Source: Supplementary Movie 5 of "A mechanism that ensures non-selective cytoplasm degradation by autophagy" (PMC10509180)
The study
The authors ask how the isolation membrane, the membrane cisterna that grows, bends and closes to become an autophagosome, is shaped in Saccharomyces cerevisiae, and what the sorting nexin Atg24 and its partners Atg20 and Snx41 do in this process. Autophagy is induced with the TORC1 inhibitor rapamycin.

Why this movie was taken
To follow isolation membranes over time in living cells lacking Atg24 (atg24Δ); Supplementary Movie 4 is the wild-type counterpart. Cells express GFP–Atg8 (green), a marker of isolation membranes, and Vph1–2×mCherry (red); Vph1 is a vacuolar membrane protein. The colours are inferred from the tags. Fluorescence images were taken at 1 min intervals, starting soon after rapamycin addition; the printed clock runs from 0 to 120 min (121 frames). The picture appears to be four tiles in a two-by-two layout, which the paper does not explain; they are probably separate fields or cells of the same strain. No scale bar is given.

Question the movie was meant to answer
In cells without Atg24, what shapes do GFP–Atg8 structures take after rapamycin, and how, if at all, do they change over time?

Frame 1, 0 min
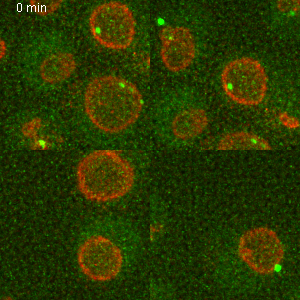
Each cell carries a large vacuole, its lytic compartment, outlined by the membrane protein Vph1–2×mCherry. When TORC1 is active it restrains autophagy; rapamycin lifts that brake, and Atg proteins assemble at a site beside the vacuole, the pre-autophagosomal structure. There Atg8 is coupled to phosphatidylethanolamine on a growing membrane cisterna. In wild-type yeast this isolation membrane expands, bends into a cup and closes as an autophagosome, which fuses with the vacuole. Atg24 is a sorting nexin that binds PI3P and pairs with Atg20 or Snx41; these cells lack it, so the movie tests whether the membrane still takes its normal shape and finishes closing.

At this early time, most GFP–Atg8 is still diffuse in the cytoplasm, with a few compact puncta on or near vacuoles and none in some cells. These are probably assembly sites or very small membranes, since Atg8 also gathers there in growing cells for the Cvt pathway; no cup or ring is resolved. Puncta lying within a vacuole's outline may sit above or below it rather than inside. The vacuole lumen shows no clear GFP build-up, so little delivery is evident yet. The upper two tiles appear to share some cells, which should not be counted twice.

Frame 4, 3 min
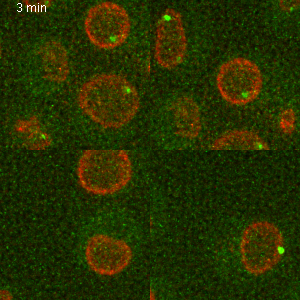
The GFP–Atg8 sites remain small and mobile, staying close to the vacuole rather than spreading into visible cups. In one cell, shown in both upper tiles, the punctum shifts from one side of the vacuole to the opposite side within about two minutes, crossing the Vph1 rim on the way, and then looks dimmer. The isolated cell's bright punctum also changes position but stays at the rim. This fits assembly sites held at the vacuole surface, where in other work Vac8 anchors them through Atg13, while the membrane or the whole vacuole moves beneath them. Rotation of the vacuole could produce the same path.

The dimming and the loss of a second punctum in the largest cell could be drift out of focus, so neither shows closure or disassembly. One vacuole changes from lobed to elongated and now underlies a punctum that lay beyond it; remodelling or a changed optical section could explain this. With no clear lumenal GFP gain, delivery is still not evident.

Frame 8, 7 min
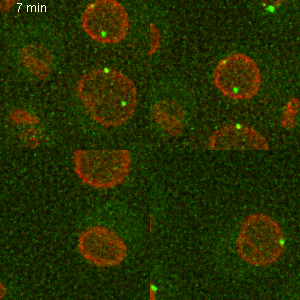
The cells are still assembling and holding Atg8 sites at their vacuoles, and none has yet formed a resolvable cup or ring. In the round-vacuole cell shown in both upper tiles, the site that had dimmed is bright again. It briefly looks double at 4 min, touches the rim at 6 min and lies within the outline at 7 min, while a fainter second site appears along the rim. The largest cell again shows two puncta. These recoveries favour movement through the focal plane over disassembly for the earlier losses. The doublet could be two sites or one that moved during exposure, so it does not show membrane elongation.

The isolated cell's site stays on the vacuole rim even as the vacuole becomes indented and then rounds up, with a faint internal Vph1 line, possibly a fold. That persistence supports anchoring, probably through Vac8. Bright sites also appear beside two vacuoles at tile edges, through recruitment or movement into view. Lumenal GFP shows no clear rise.

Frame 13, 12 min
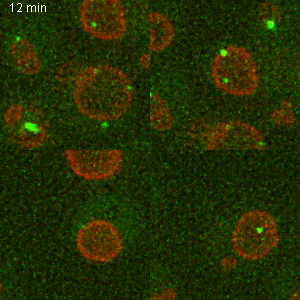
One cell now carries a bright, elongated GFP–Atg8 structure among its vacuole lobes, the first clear departure from a dot. The same cell held a compact bright site at 0–2 min that dropped from view at 3–7 min. The elongated structure appears within one minute, at 8 min, about three times as bright as that earlier site, as the Vph1 pattern beside it changes. It therefore probably entered the focal plane already formed, perhaps grown from that site. It stays elongated through 12 min, but an extended isolation membrane, a cup seen side-on and clustered sites all remain possible.

The round-vacuole cell gains Atg8 at its faint rim site, which becomes bright by 9–12 min while its other site persists. This fits recruitment after TORC1 inhibition, though focus may contribute. A left-edge cell with no earlier site gains a punctum at its vacuole at 12 min.

In the largest cell, the vacuole reshapes and a site once within its outline lies outside from 9 min, so that site was probably above or below the vacuole. Its upper site fades.

The isolated cell's vacuole extends a lobe, then a thin tail; a small separate profile at 12 min could mean fission or an out-of-plane connection. Its Atg8 site persists, now within the outline. No closure or clear lumenal GFP rise is evident.

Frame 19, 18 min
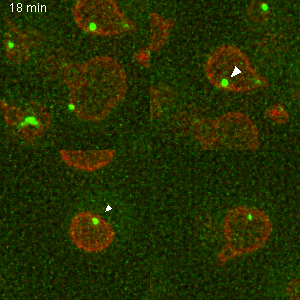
A cell that had only weak Atg8 signal at its vacuole now builds up a clear site there, probably a new assembly on the TORC1-inhibited pathway. The site, which the authors' arrowhead follows from 14 min, is faint at 13–14 min, brightens, dips at 16 min and is bright at 17–18 min. The dip suggests focus contributes, but the trend fits recruitment onto a nucleating membrane. No cup is resolved.

In the round-vacuole cell, the two sites come close together and exchange positions as the vacuole becomes teardrop-shaped. By 18 min a bright site, newly arrowed, sits at the rim, with a faint one near the tapered tip. The largest cell's bright site lies successively farther around the vacuole over 15–18 min, consistent with surface-bound movement, though its identity is uncertain.

The elongated structure becomes irregular, with an arm at 18 min near where a separate punctum lay at 17 min, which keeps clustering plausible. The isolated cell's small vacuolar profile is a connected lobe again, weakening the fission reading.

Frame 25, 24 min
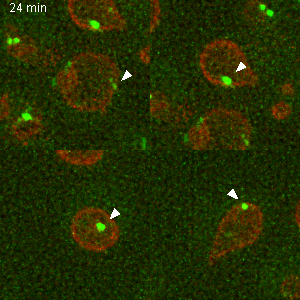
The arrowed sites in two cells accumulate more Atg8, as expected if lipidated Atg8 is being added to growing isolation membranes. In the round-vacuole cell, the rim structure enlarges, looks elongated at 23 min and is compact and oblique at 24 min, while the site near the tapered tip fades. The newer site in the lower-left cell also becomes larger and slightly irregular, and stays over the vacuole. Neither resolves into a cup or ring, so growth is plausible but shape and opening remain unclear.

The isolated cell shows two sites by 20 min; one fades, while the arrowed site lies at the vacuole's blunt end by 23 min. The largest cell's bright site is gone by 21 min, and weak rim patches appear later, one arrowed at 24 min. Without lumenal GFP gain, defocus is as likely as turnover. Single sites become pairs in two edge cells, through separation or arrival of another site. The formerly elongated structure is now compact, favouring clustering or reorientation over steady elongation.

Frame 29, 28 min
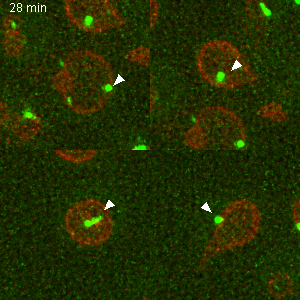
Isolation membranes in at least one cell have now probably lengthened enough to show their shape. In the lower-left cell, the GFP–Atg8 structure extends into a rod at 26 min, with one bright end near the vacuole rim and a thinner tail. It looks compact at 27 min, then is a rod again at 28 min with the bright end pointing the other way. So fast a switch suggests a persistent elongated membrane that swivels, rather than growth and collapse, though two joined sites remain possible. No cup or opening is visible.

The pair in the upper-right edge cell looks joined at 25 min, split at 26–27 min and continuous at 28 min. My earlier reading of separate sites should therefore include two dense parts of one membrane.

The largest cell builds its faint, arrowed rim patches into one bright site, consistent with Atg8 recruitment or merging. The isolated cell's site brightens while moving along the vacuole's flank, still attached. Lumenal GFP shows no clear rise.

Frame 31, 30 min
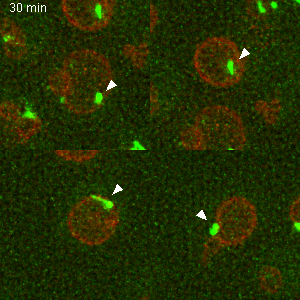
The isolation membrane in the lower-left cell has held an elongated form for three consecutive minutes, which strengthens the reading of one persistent membrane that swivels. Its bright end reaches the vacuole rim at 29 min with the tail running inward, then at 30 min the tail lies along the rim. A sheet seen edge-on or a tubular membrane could both look like this. Its bulbous end could be a thicker or folded region, or the anchored assembly site. It shows no cup.

Other cells now show elongation too. The round-vacuole cell's structure is two-lobed at 29 min and tapered at 30 min, and the isolated cell's dot becomes a short, two-lobed body beside its vacuole. Atg8-coated membrane is probably extending, although turning could also reveal existing length. The upper-right edge cell has a curved rod at 29 min, then a shorter rod beside a separate punctum, so fragmentation or a newly visible site is possible.

The isolated cell's vacuolar tail is now a constricted lobe, but fission is unproven. Lumenal GFP shows no clear rise.

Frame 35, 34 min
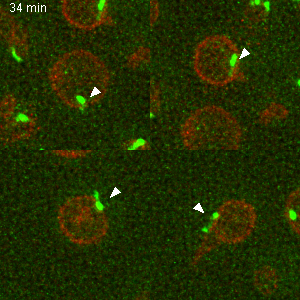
Isolation membranes are probably still lengthening, and several cells now carry extended structures with no resolvable cup. In the lower-left cell, the bulbous end stays at the vacuole rim while the thin tail swings from over the vacuole out into the cytoplasm by 32 min. This strengthens the idea that the bulb is the attached end, perhaps the Vac8-tethered assembly site, and the tail a free membrane extension. The tail looks shorter at 34 min, but tilting could explain that.

The isolated cell's two-lobed body stretches into a rod by 32 min, then into two bright ends joined by a thinner bridge at 33–34 min. One membrane with dense ends fits best, though two sites moving apart remain possible. The largest cell's site shows a tail crossing the rim from 32 min, and the round-vacuole cell's keeps a faint tail. A left-edge cell's dot is a slightly bent rod by 33–34 min. Neither closure nor a clear lumenal GFP rise is evident.

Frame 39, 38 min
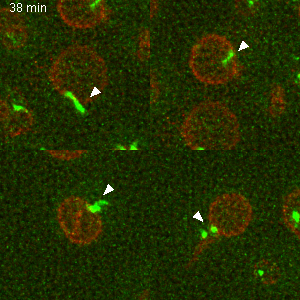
The largest cell now shows that its isolation membrane is already long. Its compact site, pressed against the vacuole, becomes a broader, bent body at 35–37 min, then a straight rod reaching from the rim into the cytoplasm at 38 min. So large a change in one minute probably reflects turning or unbending of existing membrane, after lipid supply and Atg8 lipidation had extended it. The round-vacuole cell's bulb and tail become an even rod by 36–37 min, so the bulb is not fixed; it is thinner and dimmer at 38 min, perhaps from tilt. Straight rods suit a narrow tube or a flattened cisterna seen edge-on.

The lower-left membrane pivots on its rim-held base, its tail clear at 36 min but kinked to the other side by 38 min, suggesting flexibility. The isolated cell's bridge fades and its two foci draw closer, leaving dense ends of one membrane or two sites equally possible. A small-vacuole cell gains a site at 37–38 min. There is no closure or clear lumenal GFP rise.

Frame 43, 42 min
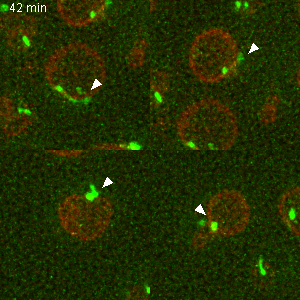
The largest cell's isolation membrane now lies along its vacuole instead of projecting from it. The rod standing off the rim at 38 min curves against the vacuole at 39 min and follows it by 41 min as a thinner arc about 1.4 times the rod's length. Growth of a flexible membrane tethered to the vacuole fits; rotation of a curved sheet could give the same view. By 42 min the arc is dimmer, with one bright end and an extra patch within the outline. Atg8 loss, defocus, or spread into the vacuolar membrane after fusion are all possible; the arc alone does not show an open cup.

The round-vacuole cell's rod also bends at the rim, becoming a dense focus and a dim outer patch, perhaps two ends of one membrane. The lower-left cell keeps its rim-held bulb and swinging tail. Meanwhile, the small-vacuole cell's dot becomes a rod by 41 min, its Atg8 signal more than doubling from 38 min as recruitment continues, and a newly visible site in the left-edge cell is rod-like by 42 min. Neither closure nor a lumenal GFP rise is evident.

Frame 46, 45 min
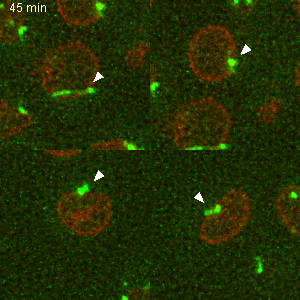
The largest cell's isolation membrane persists and is now strikingly long and straight, so the dimming at 42 min was probably focus or tilt rather than fusion or Atg8 loss. Its curved arc becomes a thin line with one bright end at 43 min, dims and bends at 44 min, then forms a rod bright at both ends along the vacuole base at 45 min, about three-quarters of the vacuole's width. A flexible membrane that straightens fits, as does a sheet turning edge-on; it has not rounded into a cup.

The isolated cell's two foci become a continuous two-lobed body by 44 min and a short rod at 45 min, favouring dense ends of one membrane. Its vacuole changes from a lobed to a bean shape, with the rod in the concavity, suggesting contact there.

The round-vacuole cell's two patches become one compact rim site, and the lower-left cell's tail shortens. Folding or end-on turning could explain both. Neither closure nor a clear lumenal GFP rise is evident.

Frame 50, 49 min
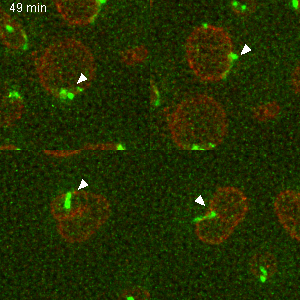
Isolation membranes now look like long, flexible sheets or tubes that lie along the vacuole, still without a wide cup. In the largest cell, a bright focus sits at one end of a thin line following the vacuole base through 46–48 min. By 49 min the line is gone, replaced by two clustered patches and a faint spot. Folding, turning out of plane or break-up could explain so abrupt a change; fusion has no lumenal support.

The round-vacuole cell shows the reverse: its compact site spreads into a thin arc along the rim by 48 min, the bright focus at one end. Its earlier compaction was therefore probably reorientation or folding. A second site appears at its upper rim.

The isolated cell's membrane becomes a longer, thinner rod, its brighter end held in the vacuole's concavity, supporting one-ended attachment. The left-edge cell's rod hooks at 48 min, then lies along its vacuole. The lower-left cell's membrane alternates between compact and rod forms, ending over a newly lobed vacuole. Lumenal GFP shows no clear rise.

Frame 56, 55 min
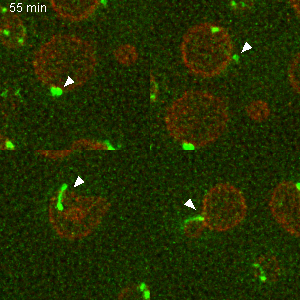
The cells are keeping their isolation membranes unusually long. In other work, wild-type autophagosomes form within a few minutes, though durations vary widely (PMC10148235); in the wild-type counterpart of this movie, one marked membrane passes from a rim dot to a small ring and fades in about 12 minutes, and another takes longer. The isolated cell's marked site has been followed since 19 min and has been elongated since 29 min. Its bright end stays in the vacuole's notch, then at 55 min marks the junction between a large and a small vacuolar profile, with the thinner part arching over the small one. Attachment there seems firm, although fission of the vacuole is unproven.

The lower-left membrane shortens at 50–51 min, then becomes a long, gently curved line with dense ends by 55 min. Reorientation or unfolding, probably with some growth, fits; the bend is not a closed cup.

The largest cell's patches gather into one bright body at the rim by 53 min. This argues against dispersal after break-up and favours folding, clustering or an end-on view; closure remains possible but unresolved. The round-vacuole cell's arc fades and its focus shrinks, through defocus or turnover, while its upper site brightens. Lumenal GFP shows no clear rise.

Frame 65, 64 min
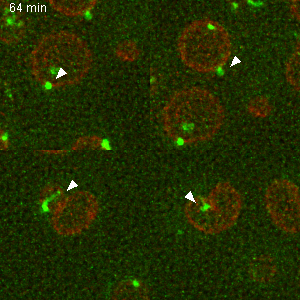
The small-vacuole cell loses its isolation membrane, the first likely endpoint in this movie. Its rod dims from 57 min and is almost gone by 64 min, while the Vph1 outline beside it keeps its brightness. Defocus or bleaching alone therefore explains this poorly; Atg8 release from the membrane or fusion with the vacuole are likelier, but no ring or lumenal GFP rise shows which.

The lower-left cell's isolation membrane bends without closing. Its long line looks short and thick at 56–57 min, forms an open, cup-like hook with dense ends at 58 min, then is a rod again at 59 min. From then it lies along the contact between two vacuolar profiles, its bright end still at the rim. Reversible bending fits, as does a curved sheet seen from changing angles; either way, curvature has not led to visible closure.

In the largest cell, the bright body resolves into a compact rim site and a broader, dimmer patch within the outline. Two parts of one membrane, partly face-on over the vacuole, fit, but separation is possible.

The isolated cell's vacuolar profiles rejoin by 58 min, so the small one was probably a connected lobe. Its Atg8 focus stays at the notch, supporting firm attachment, while the thin tail disappears from view. The round-vacuole cell's focus briefly extends along the rim, weakening my turnover reading.

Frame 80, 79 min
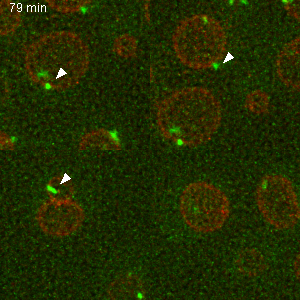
The isolated cell may be losing its isolation membrane, a second candidate endpoint after the small-vacuole cell, whose rod has not returned. Its vacuole loses the notch and rounds up by 66 min, yet the bright Atg8 focus persists over it until 72 min. By 74 min the focus has become a dim, elongated streak within the outline, and by 79 min only a faint spot remains. The Vph1 rim stays sharp, so whole-vacuole defocus is unlikely; fusion, Atg8 release or movement of the focus above or below the plane remain. With no closed ring seen beforehand and no rise in lumenal GFP away from the focus, delivery is unproven.

The lower-left cell's long membrane shortens abruptly at 67–70 min to less than half its length, then stays a short, evenly bright rod at the small vacuolar profile from 72 min. That steadiness favours folding, shortening or a stable new tilt over brief swivelling, but it still does not round up.

The largest cell keeps its rim focus and changeable patch side by side throughout. The round-vacuole cell's lower site dims by 72 min but remains at the rim, and its upper site also loses Atg8 from about 74 min. In the bottom-edge cell, a bright punctum lies at a new place within the vacuole outline almost every minute; it could be a delivered autophagic body in the lumen, or a site on the vacuole's upper or lower face.

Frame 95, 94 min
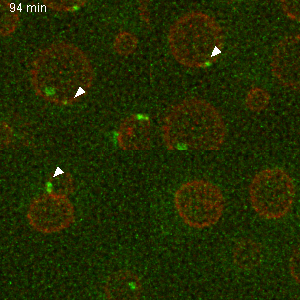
The isolation membranes are now changing in several ways, still without proven closure. In the largest cell, the rim focus moves along the vacuole away from the broader patch at 81–86 min, shrinks, and is almost gone by 94 min. The two are therefore probably separate structures, or parts that came apart. The patch stays nearly as bright while the focus loses most of its signal, so bleaching alone is not enough; Atg8 release or defocus could explain it. By 94 min the patch is rounder with a hint of a hollow centre: a tilted cup or small closed vesicle is possible, but barely resolved.

The lower-left cell's rod persists to 82 min, becomes a wedge, then a compact ball at 86–87 min, and is a dimmer, two-lobed body by 92–94 min. That return to two lobes argues against the ball being a finished autophagosome; folding or end-on turning fits.

The isolated cell's faint spot is gone by about 88 min, and the round-vacuole cell's upper site by 86 min, each with the Vph1 rim still clear, which strengthens the case for real loss. The bottom-edge cell's punctum keeps jumping about within the vacuole outline, unlike the rim-bound sites elsewhere. In the wild-type counterpart, similar mobile spots fill vacuoles after rim rings fade and look like autophagic bodies, so this may be a delivered one, though a site over the vacuole is not excluded.

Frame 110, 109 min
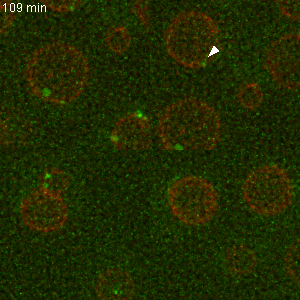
The remaining isolation membranes are losing Atg8 signal without rounding up into resolved autophagosomes. In the lower-left cell, the two-lobed body separates into two foci at 95 min and again at 98–100 min, comes back as one elongated body by 104 min, and is two foci again by 106–109 min, at about half the brightness it had near 80 min. A flexible membrane with dense ends fits, its thin middle dropping below detection, though two separate sites that meet and part are possible. This further weakens closure at 86 min.

In the largest cell, the rim focus persists only as a trace. The patch stays in place but is dimmer and looks filled by 109 min, so the hollow hint at 94 min gains no support. The round-vacuole cell's arrowed site also fades at the rim.

In a cell with two sites, one keeps a bright focus with a short tail along the rim. The other goes from a flank streak to a compact spot by 102 min, then dims and overlaps Vph1. Atg8 release, bleaching or defocus could contribute; with no clear lumenal GFP rise, fusion is unproven. The bottom-edge cell's punctum still roams within the vacuole outline, which fits a free body in the lumen better than a tethered membrane.

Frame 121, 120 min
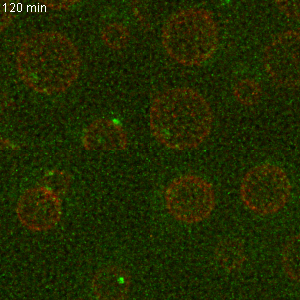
The isolation membranes persist or fade at the vacuole, and the two-hour series ends with no lasting cup or closure resolved. In the two-site cell, the dim site brightens within the vacuole outline at 113–114 min, returns to the rim by 116 min and is faint within it at 120 min. Its earlier dimming and overlap with Vph1 were therefore probably movement, not fusion. The other site stays bright at the rim. The lower-left cell's paired foci persist, then weaken by 120 min, while the round-vacuole cell's site becomes a faint rim patch. The bottom-edge cell's punctum stays bright and still changes place within the vacuole each minute, so bleaching alone cannot explain the losses elsewhere and some material may have reached that lumen.

The largest cell's patch remains broad and dim. Atg24 and its partners are proposed to hold the isolation membrane's opening wide, so membranes without them might close through a narrow mouth. Rounded bodies like this patch could be such membranes, and a missing cup does not prove failed closure. Diffuse lumenal GFP shows no clear rise, but the wild-type counterpart shows none either, so its absence says little about delivery.

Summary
Rapamycin inhibits TORC1, so Atg proteins assemble beside the vacuole and couple Atg8 to a growing isolation membrane. In wild-type yeast this membrane bends into a cup, closes and fuses with the vacuole. In these atg24Δ cells, GFP–Atg8 sites were mostly dots until about 24 min, apart from one irregular elongated structure from 8 min, and rods became common at 26–38 min. Growth probably contributed: the largest cell's rod lengthened about 1.6-fold between 38 and 45 min, though turning could expose length already present. At 38–64 min the membranes were rods, arcs, hooks or paired foci. They swivelled and bent within a minute or two, often with one end at the Vph1-marked rim. From 57 min several faded: the small-vacuole cell's rod by 64 min, the isolated cell's focus by about 88 min and the round-vacuole cell's upper site by 86 min, each while the Vph1 rim stayed clear, so Atg8 loss is likelier than defocus or bleaching alone. Some sites stayed bright to the end. Diffuse lumenal GFP did not rise, but neither did it in the wild-type movie, so this does not show failed delivery.

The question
The movie answers partly. Without Atg24, GFP–Atg8 structures begin as dots (0 and 24 min), and several become rods, most clearly the largest cell's at 38 min. They then change repeatedly: that rod curves along the vacuole at 39–41 min and is straight again at 45 min, while the lower-left membrane forms an open hook at 58 min and is a rod again at 59 min. By 64 min rods coexist with foci and a broader patch; at 120 min mostly faint patches and a few bright dots remain. No lasting wide cup or clear ring was resolved. In the wild-type counterpart (Movie 4), marked dots stay compact, one becomes a small ring at the rim at 43–45 min and fades by 47 min, and mobile spots like autophagic bodies then fill some vacuoles; no long rods were seen there. Long, persistent rods therefore go with Atg24 loss in these few cells. One optical view cannot separate tubes from edge-on sheets or reveal narrow openings.

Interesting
First, one end often stays at the vacuole while the rest swings (lower-left cell, 29–38 min; isolated cell's notch, 49–64 min). This could be a Vac8-tethered assembly site, since Vac8 anchors forming autophagosomes through Atg13 (PMC6899017); I am moderately sure of the attachment, less of its identity. Imaging Atg13 or Atg17 with Atg8, and perturbing the Vac8–Atg13 interaction, would test it.

Second, Atg8 is often densest at membrane ends, with the middle fading and returning (isolated cell, 33–45 min). This could reflect uneven Atg8 coating, folding or two touching sites; I am unsure. Fast three-dimensional super-resolution or correlative electron microscopy would distinguish them.

Third, mobile spots within vacuoles are common in the wild type, but among these mutant cells only the bottom-edge cell shows a comparable roaming punctum (about 62–120 min). Delivery may be rarer or later without Atg24, or this punctum may lie over the vacuole; confidence is low. Blocking breakdown of autophagic bodies, as in pep4Δ or atg15Δ, and counting them in both strains would test this. The rounding of tailed or notched vacuoles, by contrast, also occurs in the wild-type movie, so it does not depend on Atg24 loss.

